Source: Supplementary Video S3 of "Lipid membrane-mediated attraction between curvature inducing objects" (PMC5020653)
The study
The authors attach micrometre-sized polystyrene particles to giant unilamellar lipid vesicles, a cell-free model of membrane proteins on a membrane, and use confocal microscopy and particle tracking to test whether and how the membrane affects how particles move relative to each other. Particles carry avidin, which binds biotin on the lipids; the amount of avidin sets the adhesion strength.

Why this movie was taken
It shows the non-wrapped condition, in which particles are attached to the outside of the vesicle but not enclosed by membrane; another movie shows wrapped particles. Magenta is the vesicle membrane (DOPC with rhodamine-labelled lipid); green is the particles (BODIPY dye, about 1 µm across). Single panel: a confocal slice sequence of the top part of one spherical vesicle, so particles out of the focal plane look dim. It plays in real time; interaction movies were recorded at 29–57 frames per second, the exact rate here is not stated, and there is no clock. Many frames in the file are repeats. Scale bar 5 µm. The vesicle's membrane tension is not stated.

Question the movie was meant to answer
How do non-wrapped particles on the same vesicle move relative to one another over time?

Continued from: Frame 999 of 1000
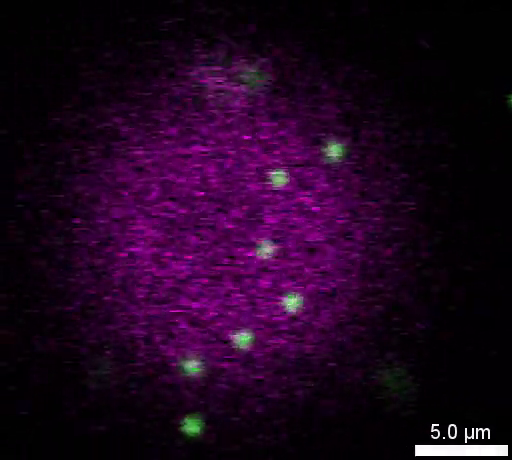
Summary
The vesicle is a fluid DOPC bilayer without a cytoskeleton. Avidin on each particle grips biotin-lipids that can flow, so bound particles can wander over its surface. About six were clear at the start (frame 1), the closest pair about 2 µm apart. Only frame numbers give time, because there is no clock and many frames repeat. Particles followed away from the rim spread diffusively: their mean squared displacement grew in proportion to elapsed frames. Displacements of different particles were almost uncorrelated overall. The upper pair closed to about 1.6 µm (frame 141), parted to 5.3 µm between frames 171 and 227, then came within about one diameter between frames 417 and 543 before reopening. Rim particles overlapped and separated by frame 669. Between frames 669 and 795 three particles gathered within about 2.5 µm and dispersed, and two close encounters present at frame 795 had ended by frame 921. At frame 999 six particles lay in a loose arc with gaps of about 3–4 µm. Rhodamine-lipid flickered frame to frame over the whole vesicle, without a lasting trend, and formed no persistent ring around any particle.

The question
Non-wrapped particles on this vesicle moved as if largely independent. Pairs approached and parted repeatedly, often with opposite changes at the same moment, and no well-resolved encounter followed to its outcome ended in capture. The best evidence is the upper pair (frames 141–227 and 417–669), the flank two (frames 399–413 and 543–669), the group of three (frames 669–795), and the near-contacts at frame 795 that had separated by 921. Between about 1.5 and 10 µm, pairs showed no net inward drift within error. These argue against strong, lasting attraction and against strong repulsion over several micrometres. In the companion movie of wrapped particles, by contrast, two or three particles stayed within about 3.6 µm of a neighbour in projection. The movie answers the question clearly by eye, but only partly in energy terms: this is one vesicle with few close encounters, and projection hides height differences near the rim.

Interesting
First, near-contacts lingered while the pair's axis turned (frames 417–543 and 669–921). Neighbours 1.5–2 µm apart shared part of their motion (correlation about 0.4), but those beyond 5 µm hardly did (0.1 or less). That fits drag coupled through lipid and water, which slows separation; a weak attraction is not excluded. Measuring relative diffusion and drift against separation in three dimensions, over many encounters, would distinguish them.

Second, particles beyond the visible cap drifted nearby without binding (frames 227–345, 383–571 and 729–993). The longest-followed one diffused about 1.7 times faster than the attached particles, so it was probably free in the water. Free particles still gave a rhodamine-channel signal about 0.3 of their dye signal, the same as the excess over the membrane at attached particles. So that excess is probably channel leak and not a membrane coat; wrapped particles in the companion movie gave a much larger one (about 0.6–0.9 in clear examples). Whether free particles lack active avidin or never reached the bilayer is unknown. Pushing single particles onto the vesicle with optical tweezers while varying biotin would test this.

Third, the middle of the cap was sparsely occupied. A followed particle came within 3 µm of its centre in only about a fifth of the frames, at 999 among them, and almost never within 2 µm. With so few particles, chance is likeliest; a slight pull of gravity down the dome is possible. Maps of occupancy from many vesicles, repeated in density-matched medium, would decide.

